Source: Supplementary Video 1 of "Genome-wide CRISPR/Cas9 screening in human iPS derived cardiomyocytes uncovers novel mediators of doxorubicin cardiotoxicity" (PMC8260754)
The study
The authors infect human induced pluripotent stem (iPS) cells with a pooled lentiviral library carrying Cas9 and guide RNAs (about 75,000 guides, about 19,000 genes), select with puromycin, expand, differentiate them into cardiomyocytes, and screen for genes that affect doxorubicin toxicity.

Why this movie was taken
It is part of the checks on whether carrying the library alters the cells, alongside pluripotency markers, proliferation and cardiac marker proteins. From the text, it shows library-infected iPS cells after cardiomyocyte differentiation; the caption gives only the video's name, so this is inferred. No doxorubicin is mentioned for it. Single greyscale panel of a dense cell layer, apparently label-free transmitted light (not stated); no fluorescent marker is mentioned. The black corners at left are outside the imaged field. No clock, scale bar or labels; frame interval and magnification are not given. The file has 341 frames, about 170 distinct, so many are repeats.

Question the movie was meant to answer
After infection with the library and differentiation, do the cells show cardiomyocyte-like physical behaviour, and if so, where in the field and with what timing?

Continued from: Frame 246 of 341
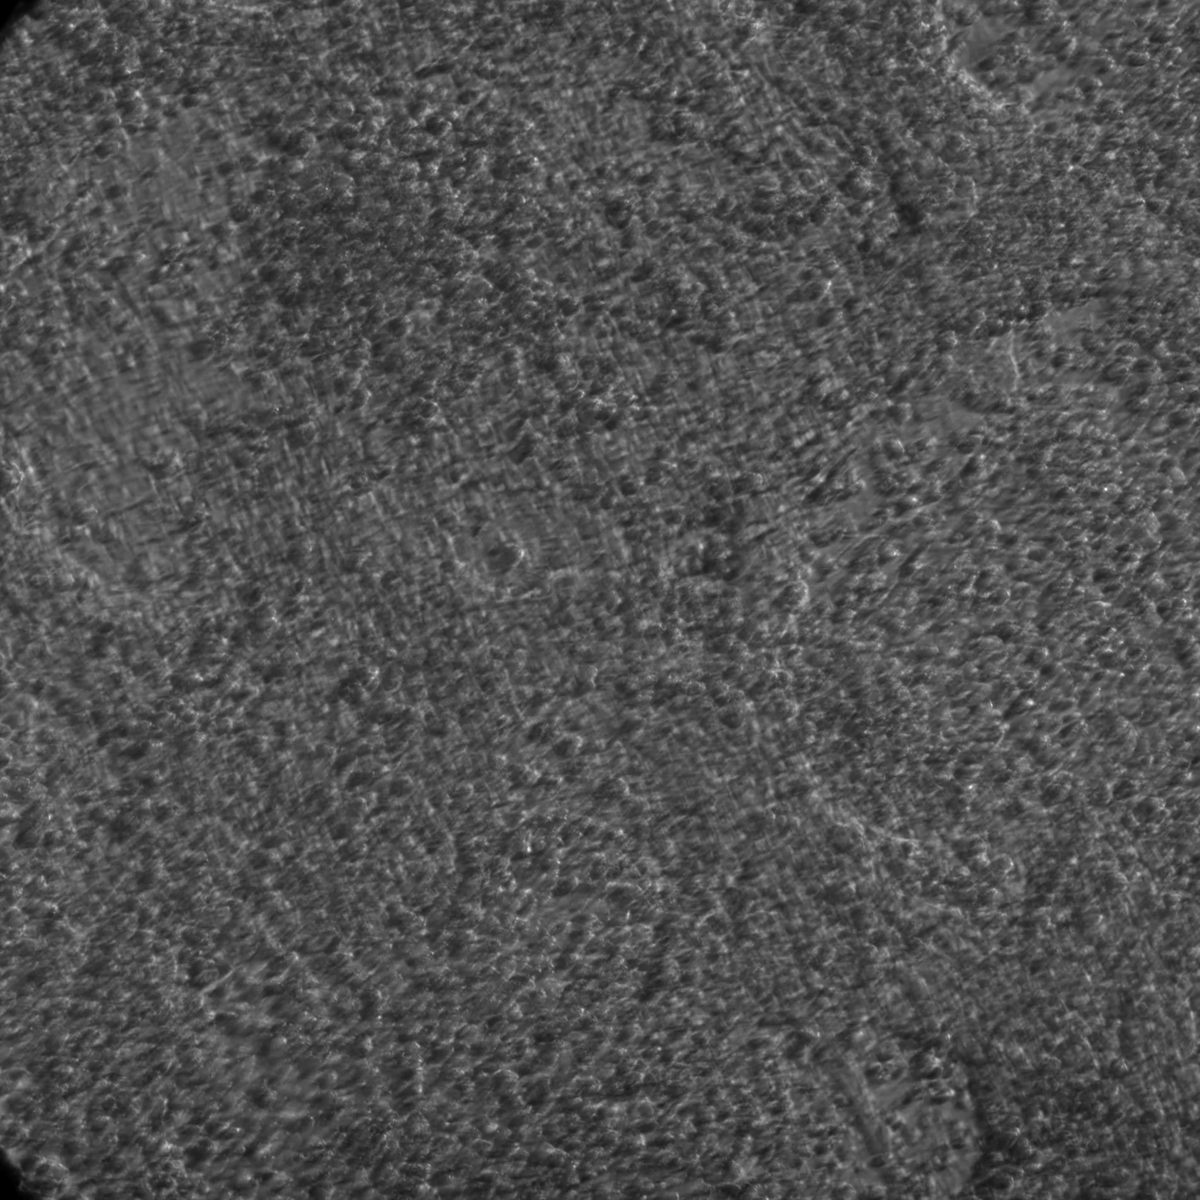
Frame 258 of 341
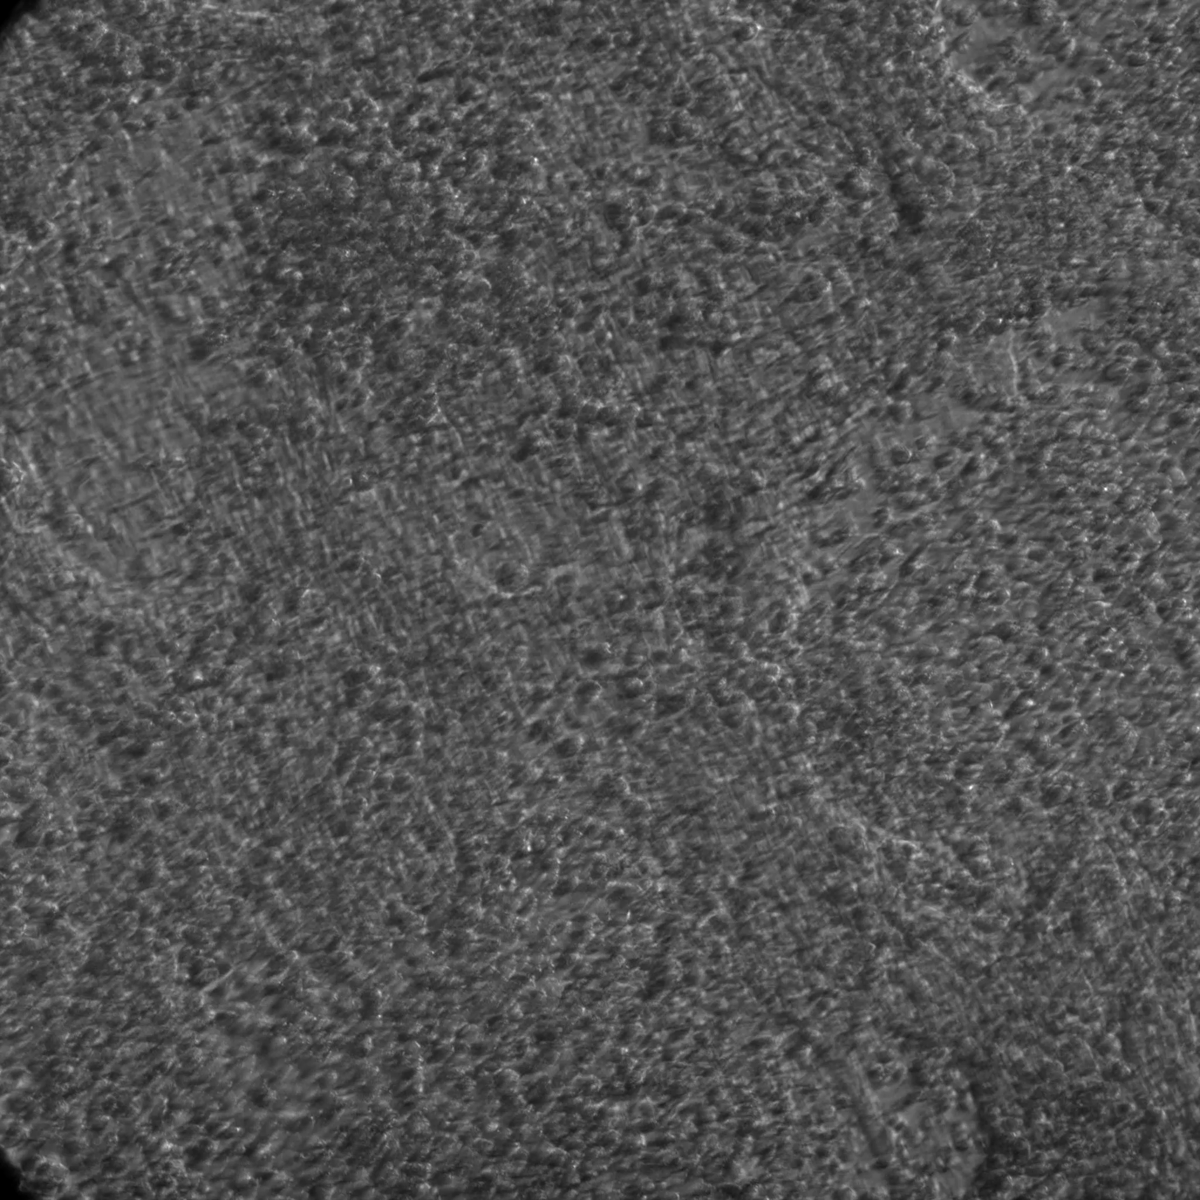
The layer goes through almost a whole beat, and the order is reversed: the central and upper-left cells now lead. At frame 250 they are about two thirds shortened, the cells above the rounded body having regrouped, while the lower-right patch has not yet shortened and is only drawn toward the centre. By 254 both are contracted and the body is a faint trace with a small bright spot at its edge. By 258 both are recoiling together, the lower-right patch without its usual head start. Images are held for four or five file frames, so shortening and recoil rates stay unknown.

This is the opposite of the start near 177 and resembles the beat near 100. The pacing site has probably moved to the upper-left part of the layer, or cells there reached threshold before the impulse from lower right arrived. Either way the link between the territories seems to conduct in both directions. In stem-cell-derived sheets the source can stay fixed for many minutes (PMC5339708), so a shift within one short movie suggests two pacing sites of similar rate.

The central beat starts about 26 file frames after the one near 222. The whole field dims from 250 to 256, probably illumination, while the thread-like edge and lower-left streaks hold.

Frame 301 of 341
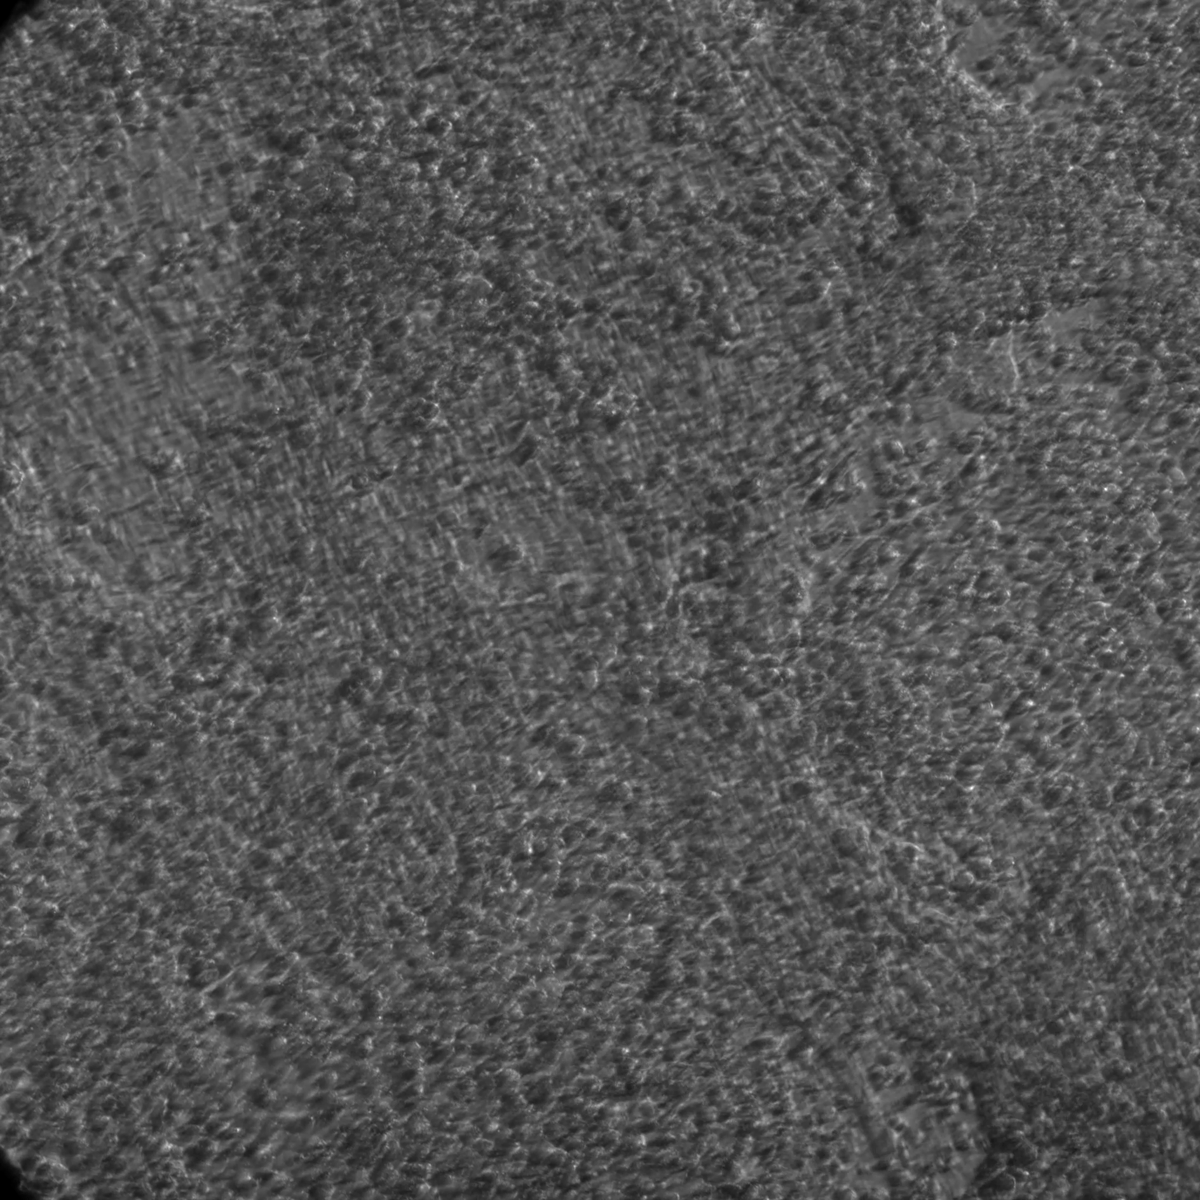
The layer finishes recoiling, pauses, makes another full beat and starts a third by frame 301, and the leader changes between the two. The layer is at rest by 267. At 271 the central and upper-left cells are shortening, blurred by their own speed, while the lower-right patch is still at rest, so this beat, like the one near 250, starts above. By 275 both territories are fully contracted and the rounded body is a faint trace; they recoil together by 284 and rest from 288. At 301 the order flips: the lower-right patch and the group just right of centre have shortened and tug the rounded body toward them, while the upper-left cells have not moved and the ring-like cell is not yet clear.

Two pacing sites probably compete, one toward the upper left and one at lower right, and whichever reaches threshold first leads. The centre-led beat began about 23 file frames after the previous one. By 301 about 30 more have passed without the centre contracting again, whereas the lower-right patch restarted after about 25. The thread-like edge and lower-left streaks hold, so shortening remains regional.

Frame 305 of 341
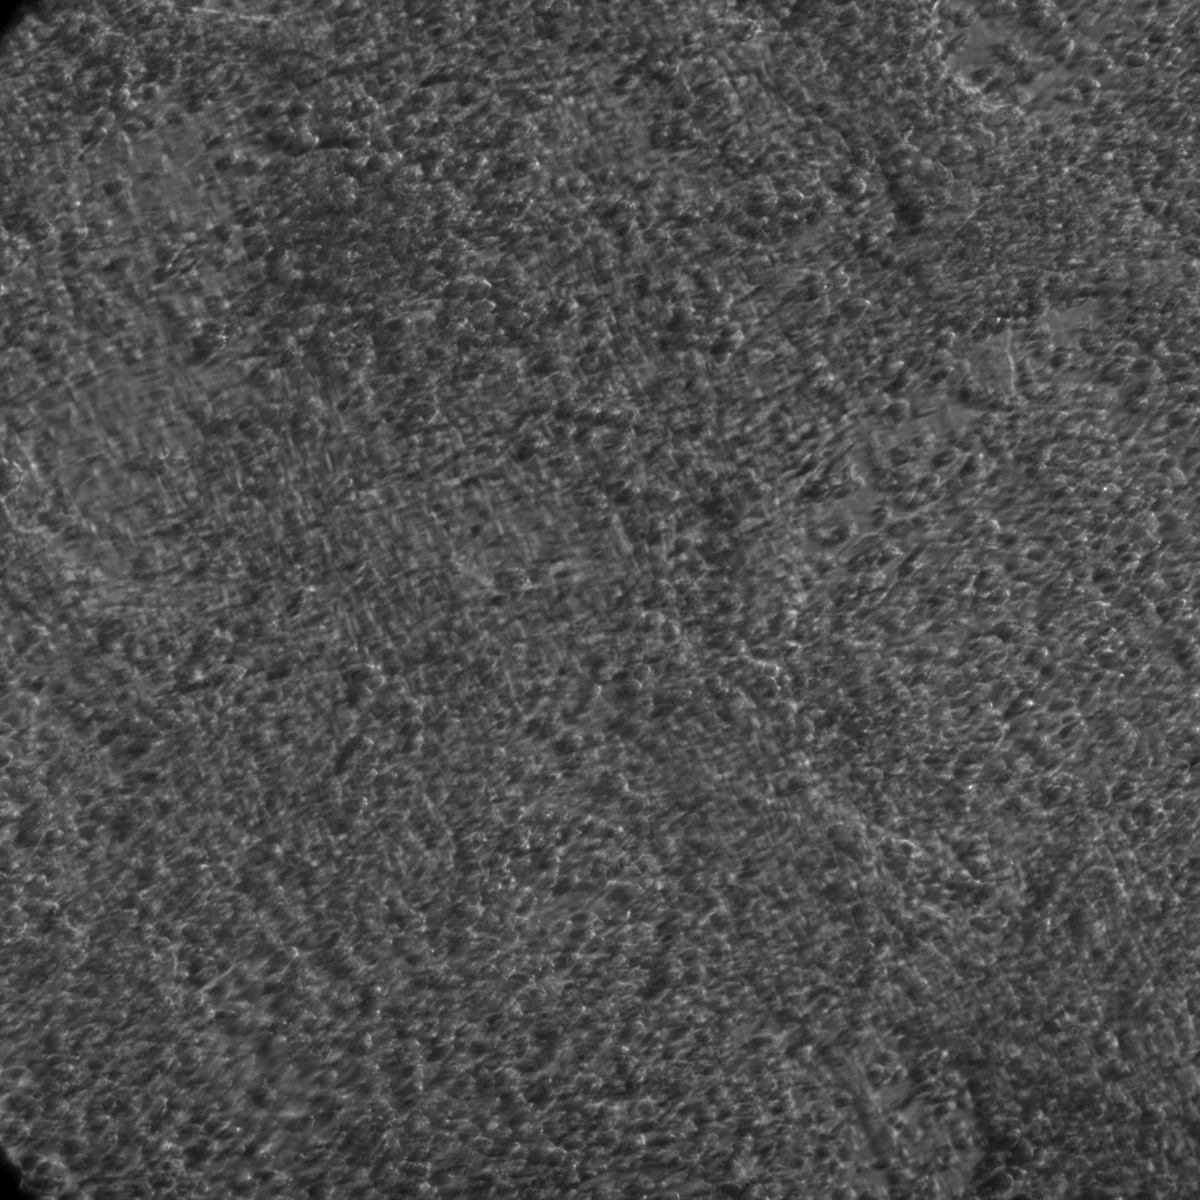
The central and upper-left cells now follow the lower-right patch into full contraction. The layer is unchanged to frame 304 because one image is held. By 305 the upper-left cells have gone from rest to full shortening: the rounded body has lost its dark centre, the angular dark shape above it is distorted, the surrounding cells have regrouped along new edges, and the ring-like cell just to the right has become clear. The lower-right patch is still about three quarters shortened. This repeats the order seen near 177, not that near 250, and again the rounded body is tugged toward the lower right and then carried the other way.

Probably excitation from lower right reached the central group, where calcium-activated myosin is now building tension. The ring-like cell appears only once the centre shortens, so it follows the central group rather than the lower-right patch.

The central beat starts about 32 file frames after the one near 271, another long gap. It coincides with the lead passing back from the centre to the lower right, as the long gap before 132 did. The thread-like edge and lower-left streaks barely move.

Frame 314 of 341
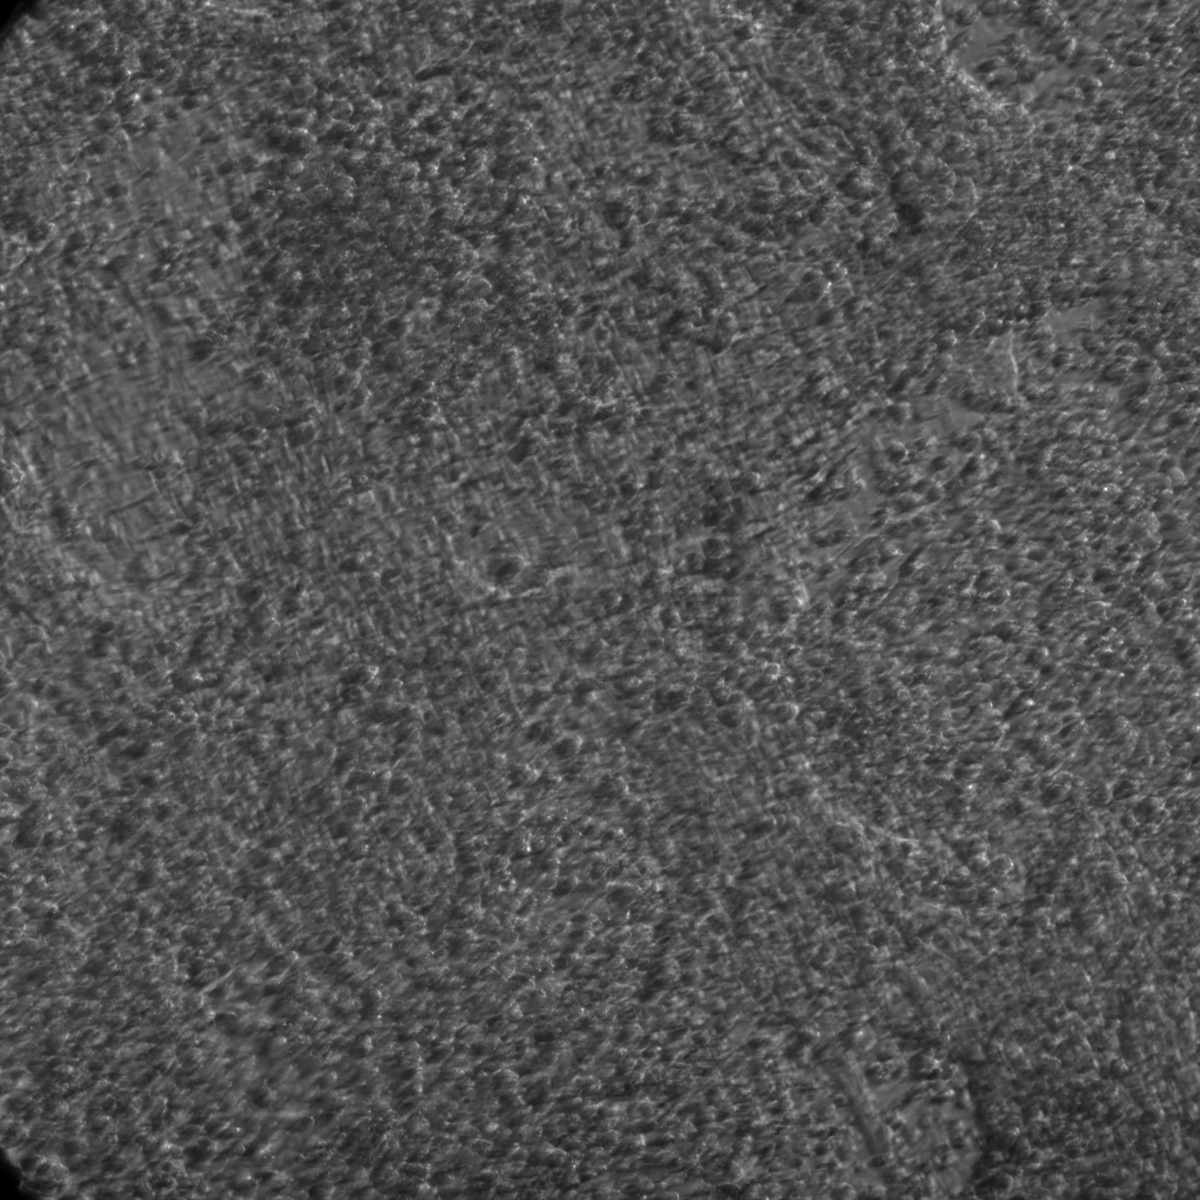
The central cells hold this beat's tension, then relax most of the way toward rest, with the lower-right patch ahead of them. The layer keeps the same shape to frame 309, one held image. By 310 the lower-right patch has mostly recoiled, while the central and upper-left cells have released only about a fifth of their shortening and the rounded body is still a faint outline. Most central recoil comes by 314, when its dark centre and rim return and the ring-like cell to the right loses its outline. The bright spot seen at rest is not back, so recoil is not quite complete.

Falling calcium is probably letting myosin detach, so stretched titin, matrix and neighbours pull the layer back. The lower-right patch shortened first and releases first, as if each territory keeps its own contraction time after a staggered start. In the centre-led beats near 250 and 271 it had no such head start in relaxing, which supports that reading.

The thread-like edge and lower-left streaks hold, so the recoil is regional.

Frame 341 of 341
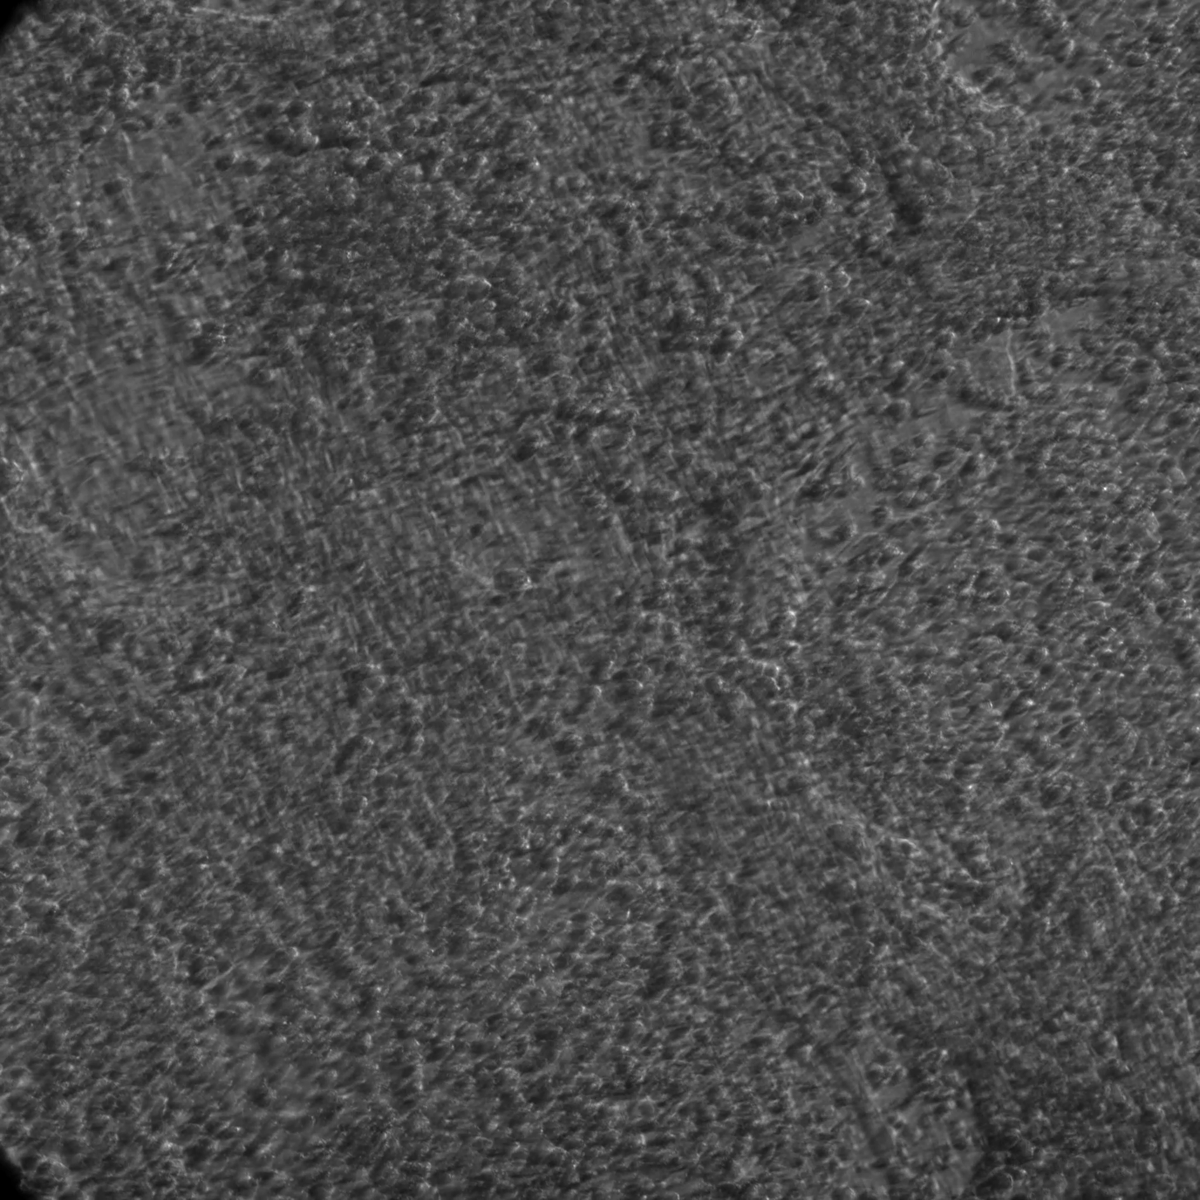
The layer finishes relaxing, stays in a long diastolic pause, then contracts once more as the movie ends, led by the lower-right patch. All parts are at rest by frame 318 and barely change through 334. At 335 the lower-right patch is fully shortened and sharp, while the cells right of the rounded body, and a band running up from them, are blurred by shortening in progress and the upper-left cells have hardly begun. By 341 the centre and upper left have contracted, the rounded body is a faint trace and the ring-like cell is clear. That image catches the beat on its way from lower right, past the centre, to the upper left.

The central beat begins about 33 file frames after the one near 303. Neither territory beats in the pause, so the pacing cells probably reached threshold late rather than firing without spread.

The thread-like edge and lower-left streaks still hold. The layer therefore shows spontaneous, repeated, somewhat irregular contraction that spreads between two territories, a cardiomyocyte-like behaviour. The movie cannot show which cells are myocytes, whether quiet areas are non-myocytes, or, without uninfected cells for comparison, whether the library changed the rhythm.

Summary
Cardiomyocytes in the sheet are probably beating spontaneously, since no pacing is described. In cardiomyocytes generally, depolarisation admits calcium, further store release engages myosin, and calcium removal lets titin, matrix and neighbours recoil the tissue. Only the mechanical result is visible here.

Two territories contract: a large central and upper-left group and a patch at lower right. The central group began 14 contractions, near file frames 7, 29, 50, 76, 97, 132, 154, 179, 200, 222, 248, 271, 303 and 336. These are usually 21 to 26 frames apart, with three longer gaps of 32 to 35 before 132, 303 and 336. The lower-right patch contracted 15 times. It led most beats (clear at 5, 27, 48, 130, 177, 301 and 335), shortened near 70 without the centre following on time, and followed the centre near 80, 100, 250 and 271. Each time the tissue returned to almost the same shape (1 and 246 at rest, 181 and 341 contracted). The broad area right of centre stayed still, and the thread-like edge and lower-left streaks barely moved. Each image is held for four or five file frames, so a usual cycle is only five or six images and true rates are unknown.

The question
Partly answered. The cells do show cardiomyocyte-like behaviour: repeated group contraction with recoil. Active shortening is strongest in the centre and upper left and is also present in the lower-right patch; the smooth left patch shifts strongly but may only be pulled. Timing is rhythmic but somewhat irregular, with the motion usually running from lower right to upper left and sometimes the reverse. Beats per minute cannot be given. The movie cannot identify which cells are myocytes or confirm that they carry the library, and without uninfected controls cannot show that the library leaves beating unaltered.

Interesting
1. Two pacing sites seem to compete. The lower-right patch leads most beats, yet the centre leads near 76, 97, 248 and 271. Confidence is high for the change in mechanical order, moderate for two pacemakers, because contraction order need not match excitation order in such sheets (PMC7511828). Fast voltage mapping would test it.

2. Near 70 the lower-right patch beat alone, the centre contracted late, and the patch contracted again after about 13 frames. Either the impulse was delayed and came back, or it was blocked and the centre fired by itself. The usual lag between territories, up to about a fifth of a cycle, suggests a weakly coupled link: conduction of 35 to 120 mm/s, measured in a stem-cell-derived monolayer (PMC5339708), would probably cross such a field much faster, though scale and frame rate are unknown. Confidence is high for the event, low for the route. Voltage mapping with a gap-junction blocker would help.

3. Long gaps last about one and a half usual cycles, and neither territory beats during them, so late or reset pacing seems likelier than blocked conduction. Two of the three fall where the lead passes from the centre back to the lower right. A badly timed impulse can lengthen the next cycle in iPS-derived cardiomyocytes (PMC12900431). Confidence is moderate. Time-stamped calcium imaging would test it.

4. The still area lies between the two territories and may be non-myocytes, uncoupled myocytes or firmly anchored tissue. Scattered knockouts would not readily give so large a patch unless clonal, while coupled neighbours could hide a non-contractile cell by dragging it. Confidence is high for the regionality, low for the cause. Troponin staining and local guide sequencing would help.

